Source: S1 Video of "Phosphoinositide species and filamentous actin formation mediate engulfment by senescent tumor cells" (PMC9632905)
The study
The authors use live imaging and fluorescent biosensors to study how human and mouse tumor cells made senescent by chemotherapy interact with, and can take up, whole neighbouring cells.

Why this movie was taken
It is part of the basic description of actin. MCF-7 human breast cancer cells expressing LifeAct-GFP (green, marks filamentous actin) were treated with 250 nM doxorubicin for 24 h, washed, and plated with untreated, proliferating MCF-7 cells expressing mCherry (red). The paper calls the green cell the predator and red cells the prey. Filmed on day 7 after doxorubicin. Live confocal stacks of 11 planes, 1.6 µm apart, 4 time points per hour over 6.75 h, shown as a 3D volume inside a wire-frame box. A title card opens the file. Part A is the whole volume; part B is the same recording with the top of the green cell cut away to show its interior. The parts appear to follow one another. No clock or scale bar is visible in the two frames checked.

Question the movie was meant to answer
Where is filamentous actin in the green cell while it is with the red cells, and does this change over time?

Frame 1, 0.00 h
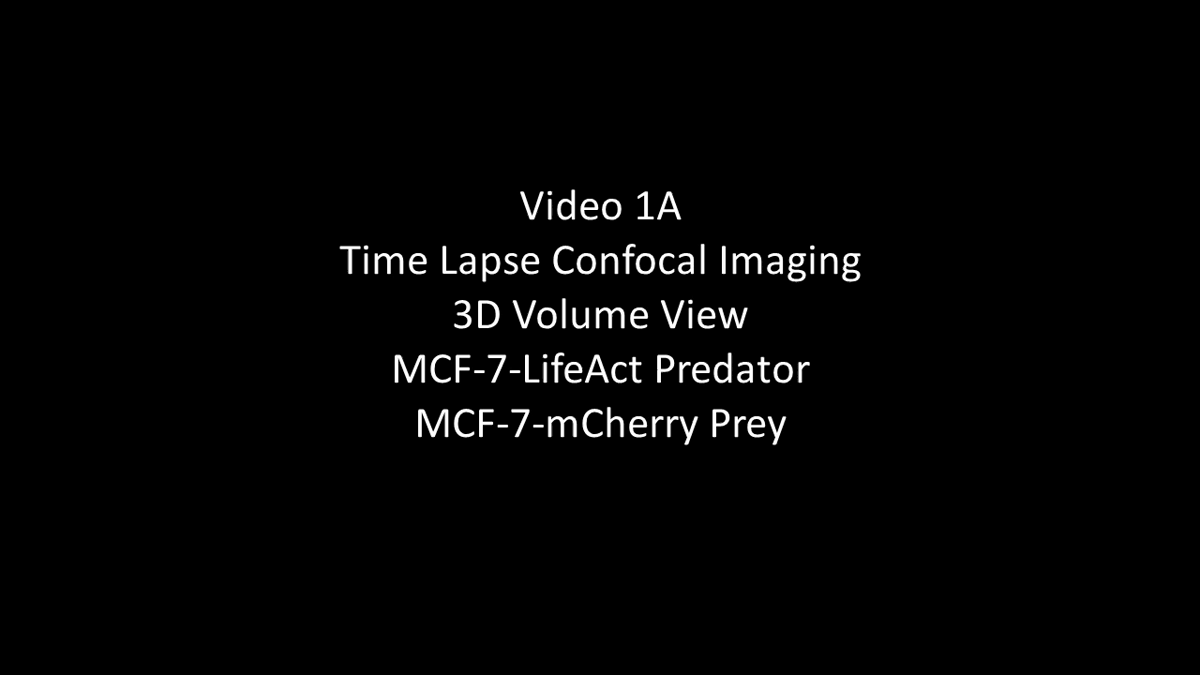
The system is a pair of MCF-7 breast cancer cell populations that differ in their history. Doxorubicin poisons topoisomerase II and breaks DNA; in MCF-7 cells, which retain wild-type p53, this is known to drive lasting arrest through p53 and p21, leaving large, flat, metabolically active senescent cells. The untreated neighbours keep proliferating and carry mCherry, which probably fills their cytoplasm and so reports where their bodies and fragments go.

LifeAct-GFP binds filamentous actin in the senescent cell only. Actin normally forms a cortex under the membrane, stress fibres at the base, and branched networks that push out protrusions. In phagocytes, polymerising actin builds a cup around a target and is usually lost once the vacuole closes. In entosis, by contrast, actomyosin in the inner cell drives its own entry. The movie can therefore ask whether the senescent cell gathers actin around its neighbours, and for how long, but it cannot see actin in the mCherry cells.

This frame is only the title card for the whole-volume view, so no cell's state can be judged yet. "Predator" and "prey" are the authors' names; contact or engulfment still has to be shown.

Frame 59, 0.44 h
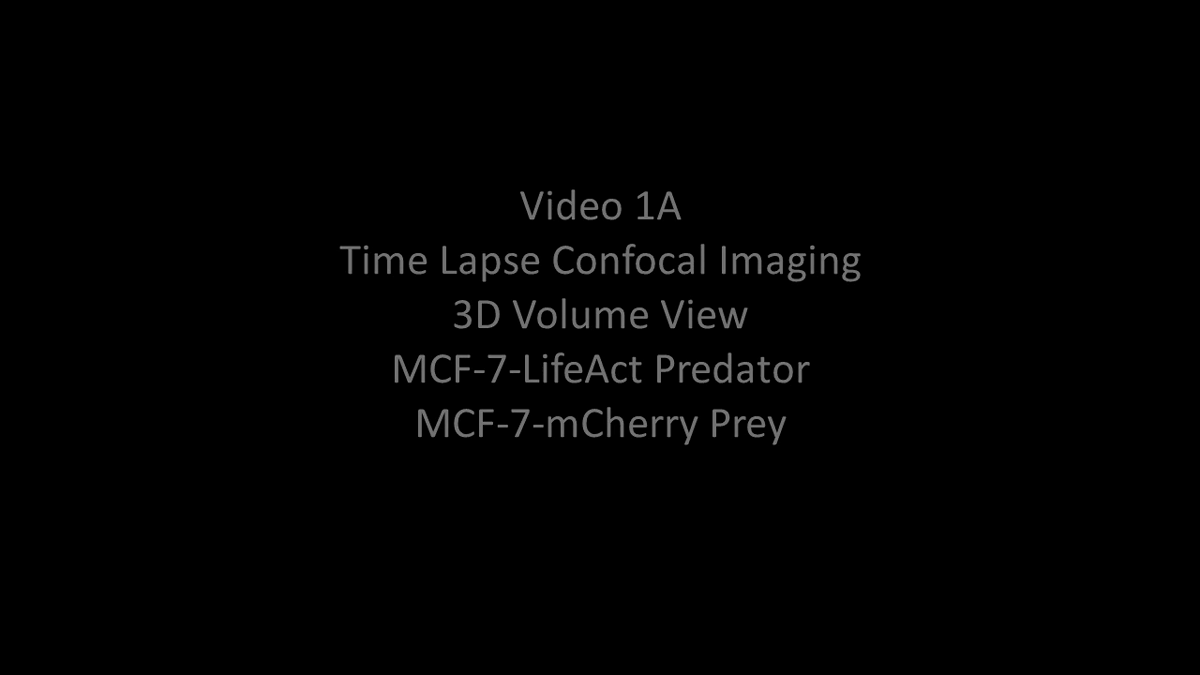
The cells are still out of view: the title card is only fading out, so neither the senescent LifeAct-GFP cell nor its mCherry neighbours can be said to have done anything yet. The 0.44 h on the label is also not time the cells lived through, because the title takes up these frames; elapsed biological time should be counted from the first frame that shows cells.

When they appear, the first thing to settle is the starting state. If an mCherry cell is already enclosed, LifeAct around it would mean that actin persists on, or returns to, a closed vacuole, rather than that a cup is being built. If it is only touching the senescent cell, LifeAct at the contact could be a forming cup or just ordinary cortex at a cell-cell junction, and only the later time points could separate these.

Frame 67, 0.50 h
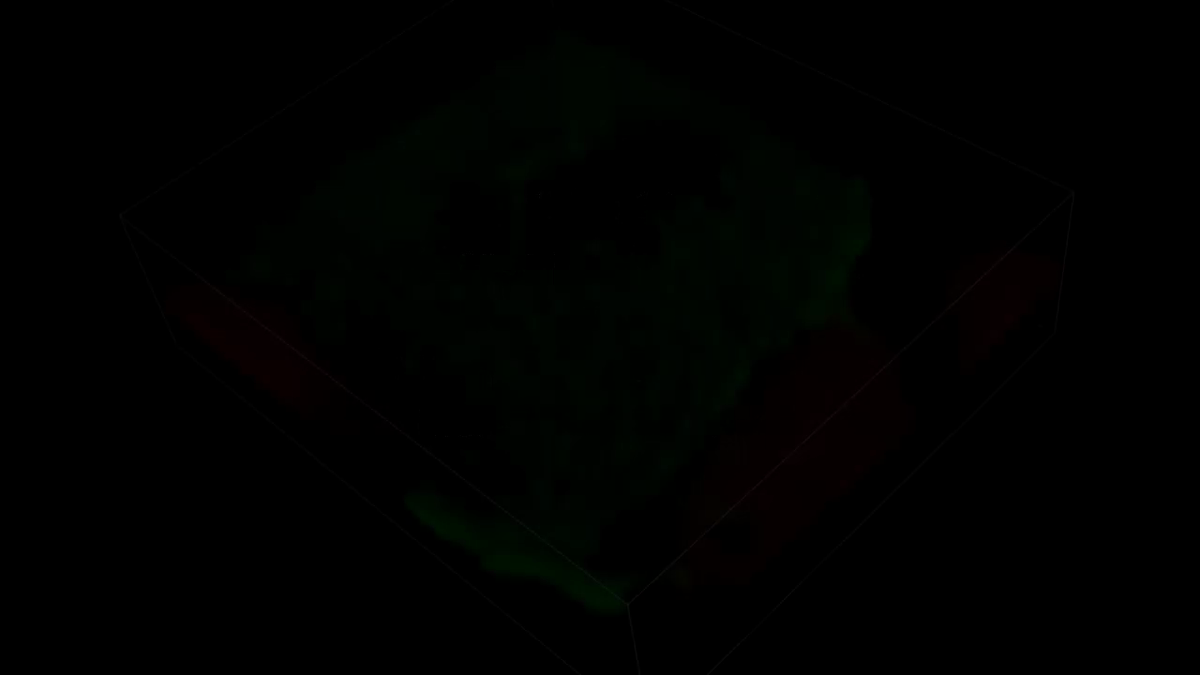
The senescent cell begins as a large, spread body that fills much of the imaged volume, with at least three mCherry bodies around its sides. That size fits a cell that kept growing after doxorubicin stopped its divisions. The largest mCherry body lies along the senescent cell's flank and appears to touch it at one end, where the LifeAct-marked edge is bright.

Filamentous actin there could be an early cup, but cortex at an ordinary cell-cell contact would look the same. An equally strong or stronger band runs along another margin, mostly away from that neighbour, so actin enrichment is not specific to contact; this band may be a ruffling or adhesive edge, or part of another LifeAct cell.

No mCherry cell is visibly enclosed, but the outer LifeAct surface could hide one. The view is still fading in, so the dark patches on the cell's top cannot be read as openings or actin loss.

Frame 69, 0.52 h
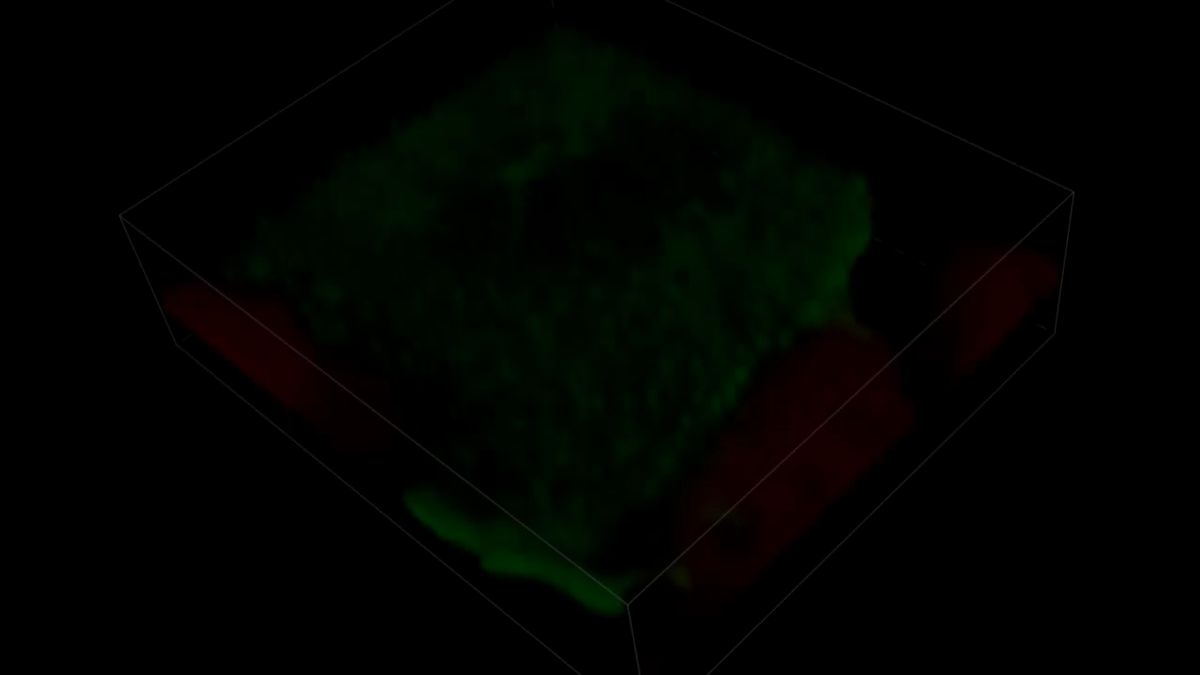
The cells have not visibly moved; this is still the first time point, emerging from the fade. The senescent cell's cortex can now be read, though: filamentous actin forms many small puncta and short ridges over its upper surface, probably microvilli or small ruffles, which MCF-7 cells are known to carry. Much of the earlier dark patchwork has filled in with LifeAct, so it was mostly the fade; the broad area near the top that stays dim probably has a thin cortex, perhaps where the nucleus leaves little actin-bearing cytoplasm beneath the surface.

Along most of the flank, a row of puncta faces the large mCherry neighbour across a dark gap, with no continuous actin sheet around it. The two signals meet at one end, and small mixed spots lie at the other end and beside a dark, vacuole-like hole in the mCherry cell. These could be fine LifeAct protrusions touching it or overlap in projection. Localised contact is therefore better supported than a cup, and no uptake is visible.

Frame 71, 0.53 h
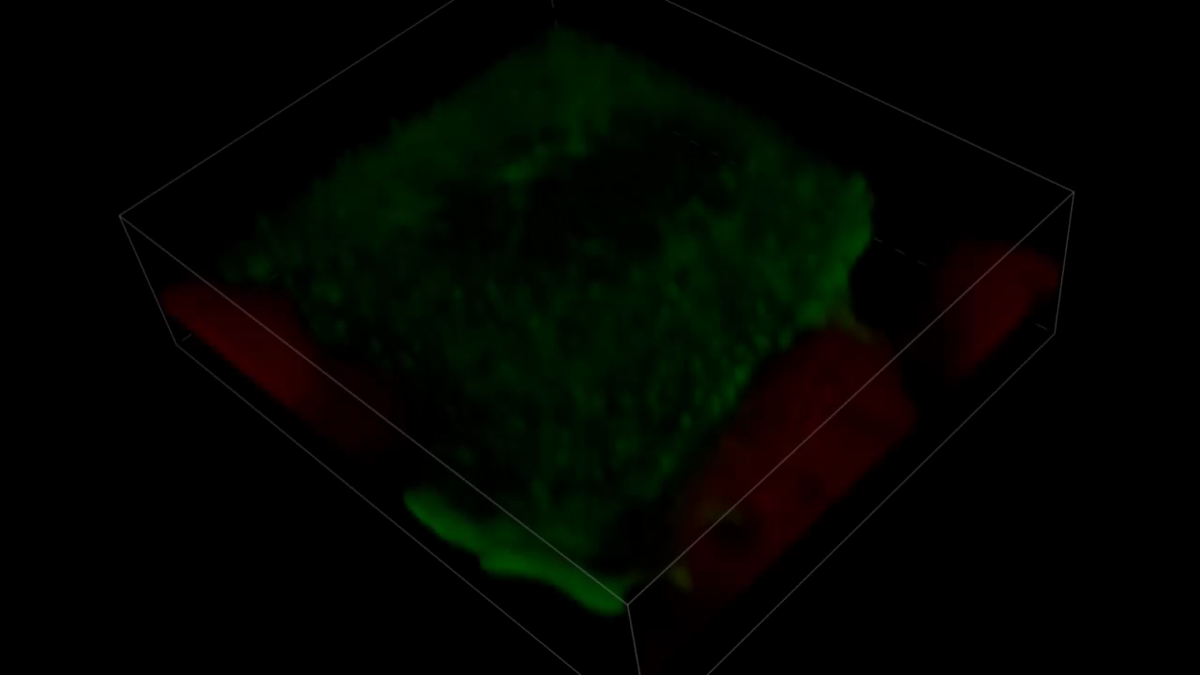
The senescent cell and its neighbours have not visibly moved. This is still the first time point: LifeAct and mCherry brighten together while every outline stays in place, so the gain is the fade-in and not new actin polymerisation.

The clearer signal does firm up the starting state. The row of actin puncta facing the large mCherry neighbour now resolves into separate dots, as expected for the tips of microvilli or short protrusions, and the dark gap beside them persists. The senescent cell therefore shows no continuous actin cup along this flank, although a thin membrane poor in actin would go undetected. The dim area near its top also persists, which favours sparse cortical actin there, perhaps over the nucleus, over a fade effect. The mCherry neighbour looks intact, with a few small dark holes that are probably vacuoles or organelles excluding the protein.

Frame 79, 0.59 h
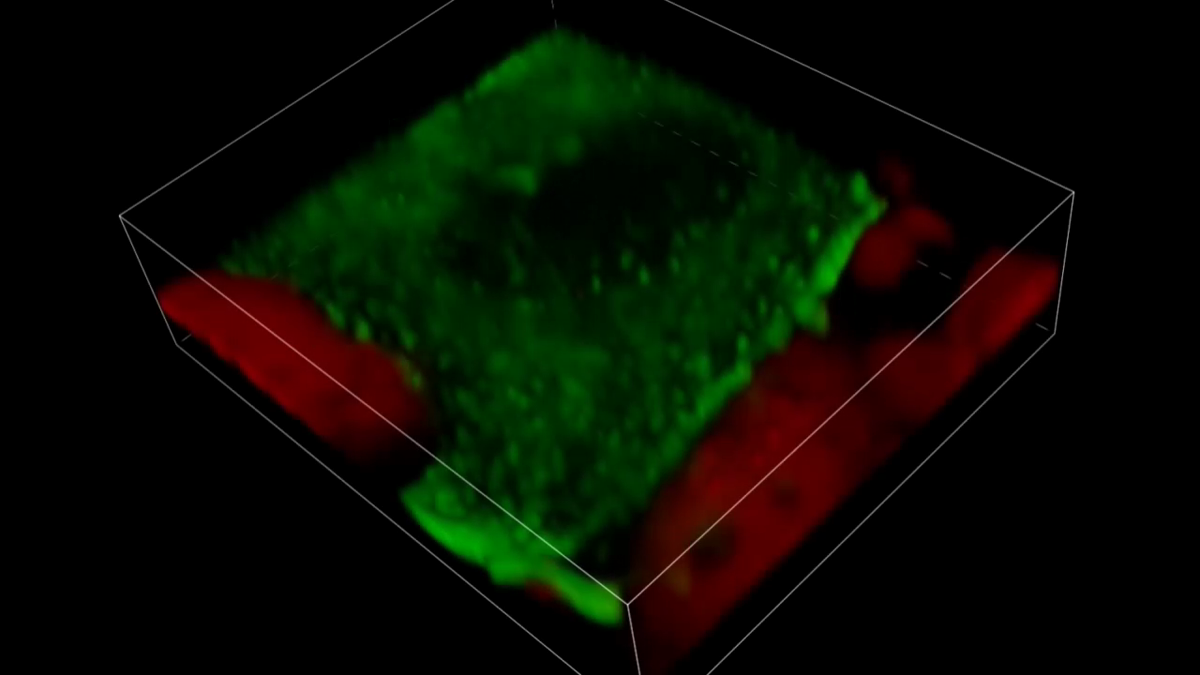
The neighbours have come into closer contact with the senescent cell, in one abrupt step that is probably the first 15 min interval; the brightening afterwards is still fade-in. The large mCherry neighbour extends along the flank and now looks continuous with the body beyond it, while its dark holes stay put, so it probably spread rather than migrated. A second neighbour, on the opposite flank, reaches farther along the senescent cell, and separate mCherry lobes appear beside the far actin-rich edge.

The senescent cell's cortex changes too. Puncta facing the large neighbour now look like a partly continuous ridge, puncta border the second neighbour, and the strong marginal band widens into a ruffle-like sheet with an mCherry spot beneath it. Rac- and Arp2/3-driven branched actin could produce this, as could junctional actin. Because many outlines changed together, focus drift may contribute. Contact is clearer, but no LifeAct encloses a neighbour, so uptake remains unshown.

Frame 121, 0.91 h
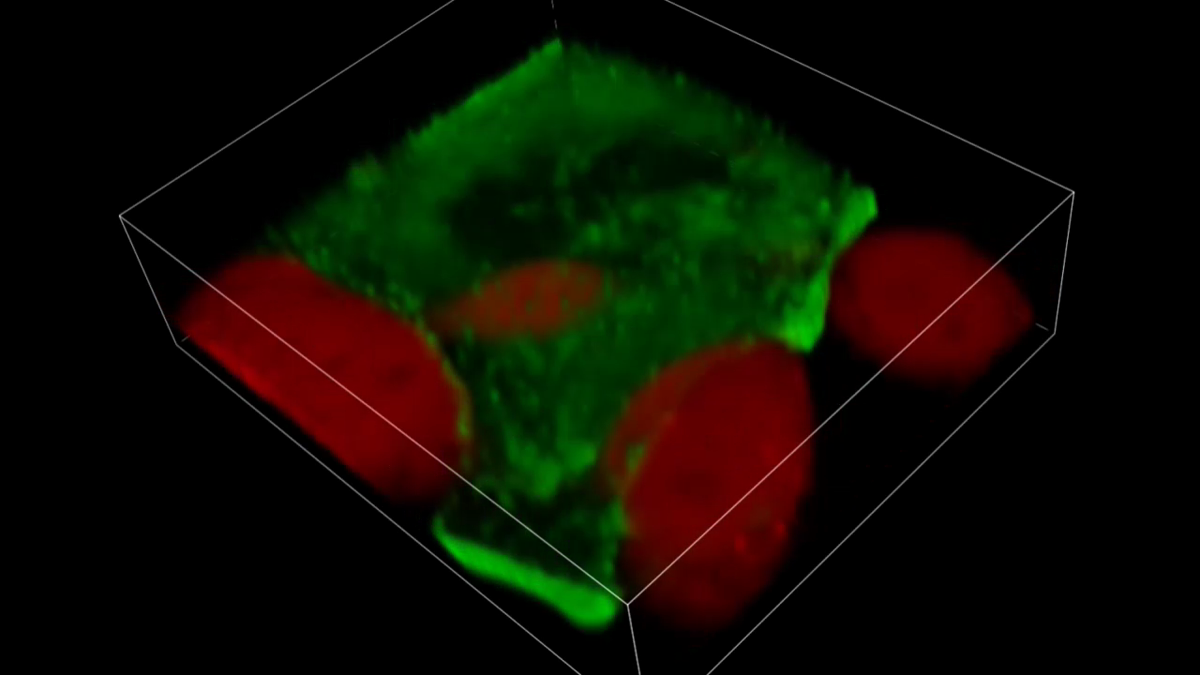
The proliferating neighbours round up into taller, dome-like bodies pressed against the senescent cell, whose margin becomes concave around them. This builds over three successive time points by steps of similar overall size; the visible area of the neighbour on the opposite flank grows by about three-quarters, so it gains height in the view rather than shrinking in place. Rounding from retraction or crowding, movement into the field, or focus drift exposing taller sections could all contribute. The large neighbour separates from the body beyond it, so my earlier reading that it was spreading did not hold; the two are probably different cells.

The senescent cell's ruffle-like sheet narrows to a smooth band, while its far edge keeps a thick LifeAct band, now abutting a neighbour. Along the large neighbour the row of puncta thins, leaving a fine LifeAct line with mCherry on both sides, so the cells now overlap there.

Several faint mCherry patches appear within the senescent cell's outline, then largely give way to one clear oval speckled with LifeAct. It may be an enclosed cell, or one lying under or over the senescent cell. No complete actin shell surrounds it, so uptake is possible but unproven; the cutaway should help.

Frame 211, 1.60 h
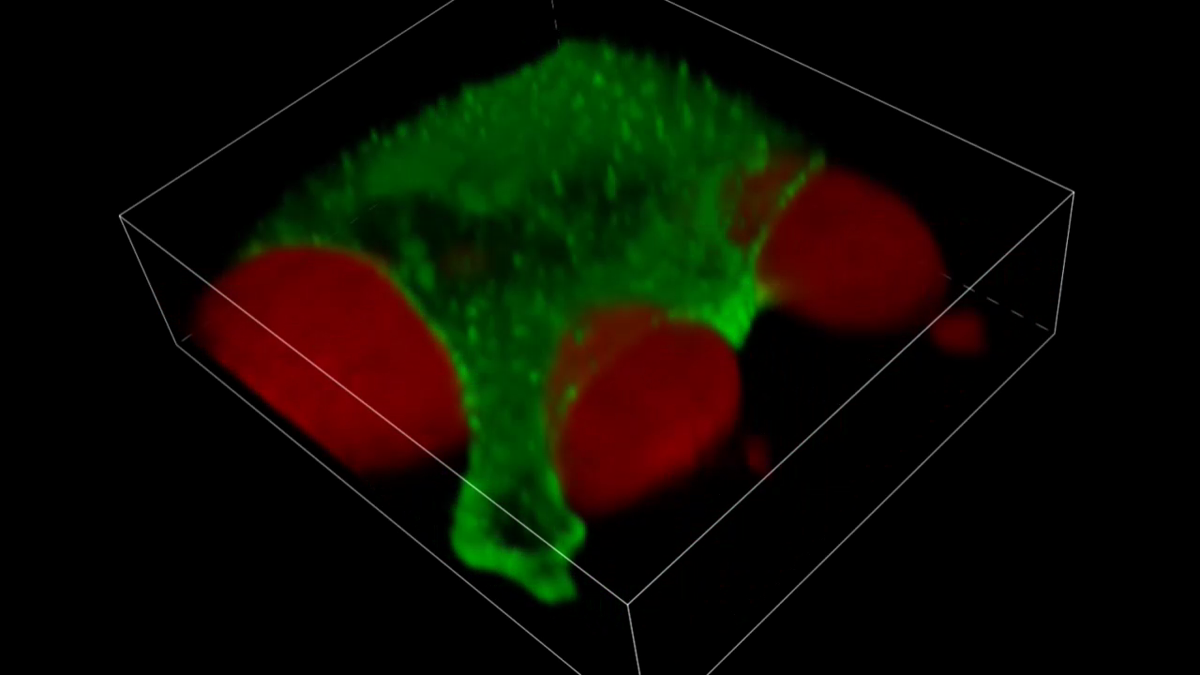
The senescent cell is being shaped around its neighbours: the part of its body between the two nearest ones gradually narrows into a stalk, ending in a foot that keeps a thick LifeAct rim. The rim is probably still adherent while the stalk retracts or is squeezed from both sides; actomyosin tension could do this, but myosin is not labelled.

The middle neighbour, which is the large cell of the first frames, draws in its outer end, briefly leaving a tail, and rounds into the concavity. Its overlap with the senescent cell broadens for one time point, shrinks, then widens again, with a beaded LifeAct line across it. The farther neighbour also moves inward, ending with mCherry on both sides of such a line. Senescent margins may be climbing over these cells, or the neighbours may be pushing underneath. Dense actin persists in the wedge between them, but no cup closes.

The internal oval I considered possibly enclosed is lost at the next time point, and fainter patches come and go elsewhere, so mobile parts of neighbours under the senescent cell now seem likelier than a stably held whole cell.

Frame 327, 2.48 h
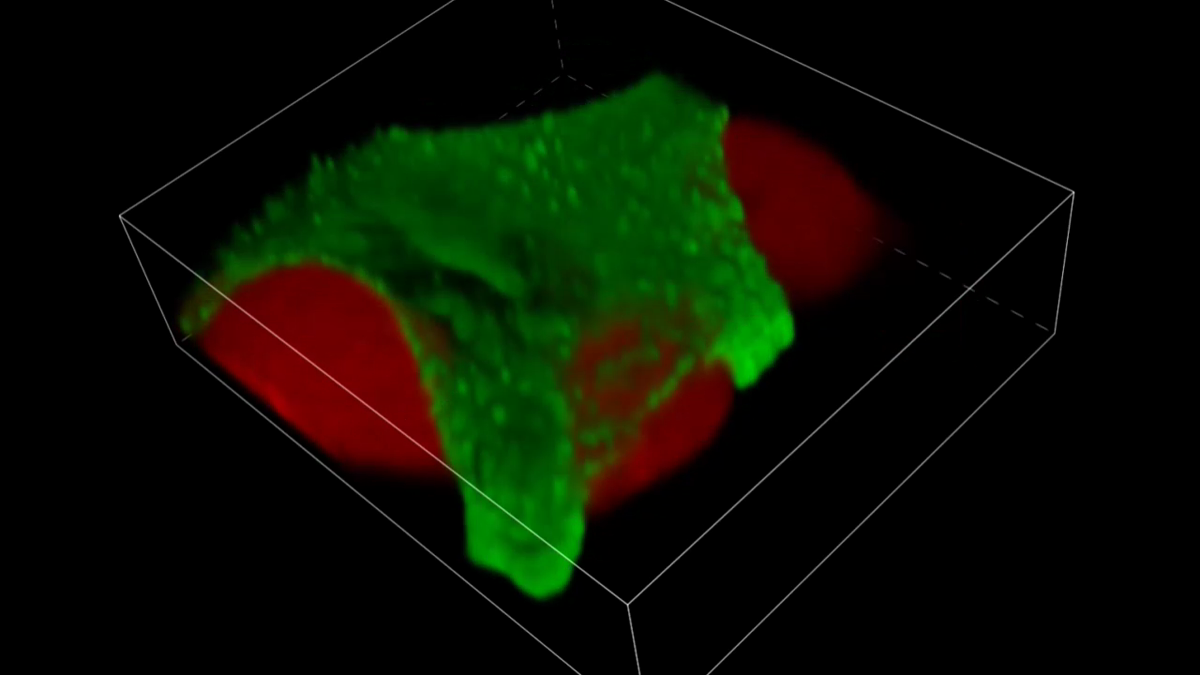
The senescent cell is advancing over the middle neighbour: the beaded LifeAct line moves outward and the exposed mCherry shrinks by about 70% to a crescent, over eight time points, or about 2 h at four per hour. The neighbour's outer edge hardly moves meanwhile, so climbing over is now likelier than the neighbour pushing underneath. The mCherry behind the line first grows, then dims as LifeAct streaks cross it. Beside it, the actin-dense wedge steadily enlarges into a blunt lobe, and the stalk's foot changes from a rim around a dark centre to a more filled, broader end. Branched actin assembly probably drives both, though contraction could also concentrate filaments.

Coverage is selective and reversible. The farther neighbour loses most of its overlap and ends against a sharp concave margin; an mCherry lobe beyond it appears and withdraws, perhaps a protrusion or another cell. LifeAct now also flanks the outer end of the neighbour on the opposite flank.

The senescent cell's back edge draws in, and its dim upper area gains LifeAct with folds, as if the cortex there thickens or wrinkles while the cell becomes more compact. No neighbour is visibly enclosed.

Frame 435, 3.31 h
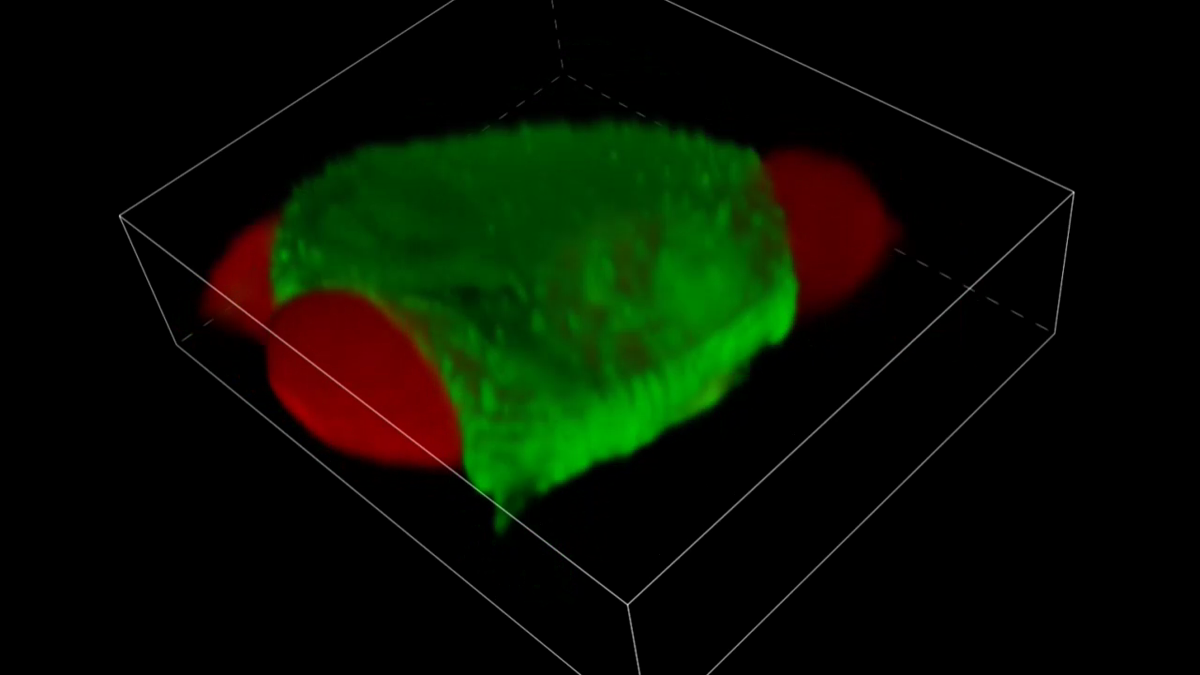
The senescent cell completes its visible coverage of the middle neighbour, and the last part happens differently from the climb. The exposed mCherry crescent holds its size for two time points, then vanishes in three steps, about 45 min. During most of that loss the LifeAct rim stays almost still while the neighbour's outer edge moves inward beneath it; only afterwards does the rim thicken and push outward. The neighbour is therefore being pulled in or is withdrawing under the rim, rather than simply being overrun. Myosin-driven tightening of a cup is known to finish engulfment in macrophages [PMC8585483], and contraction by the neighbour itself is also possible; neither is reported here.

The actin-rich lobe and the stalk become joined by one thick, ribbed LifeAct band, whose ribs may be filament bundles or membrane folds, while the foot dims and retracts to a thin spike, probably a retraction fibre. Behind the rim, a broad LifeAct patch brightens by nearly half amid fading mCherry, unlike the rest of the upper surface, consistent with actin gathering over the covered cell. The surface puncta thin to about half their density.

This is the strongest sign of uptake so far, but the underside is unseen, so a closed vacuole is unproven. The other neighbours remain largely exposed, and another mCherry body emerges beyond the one on the opposite flank.

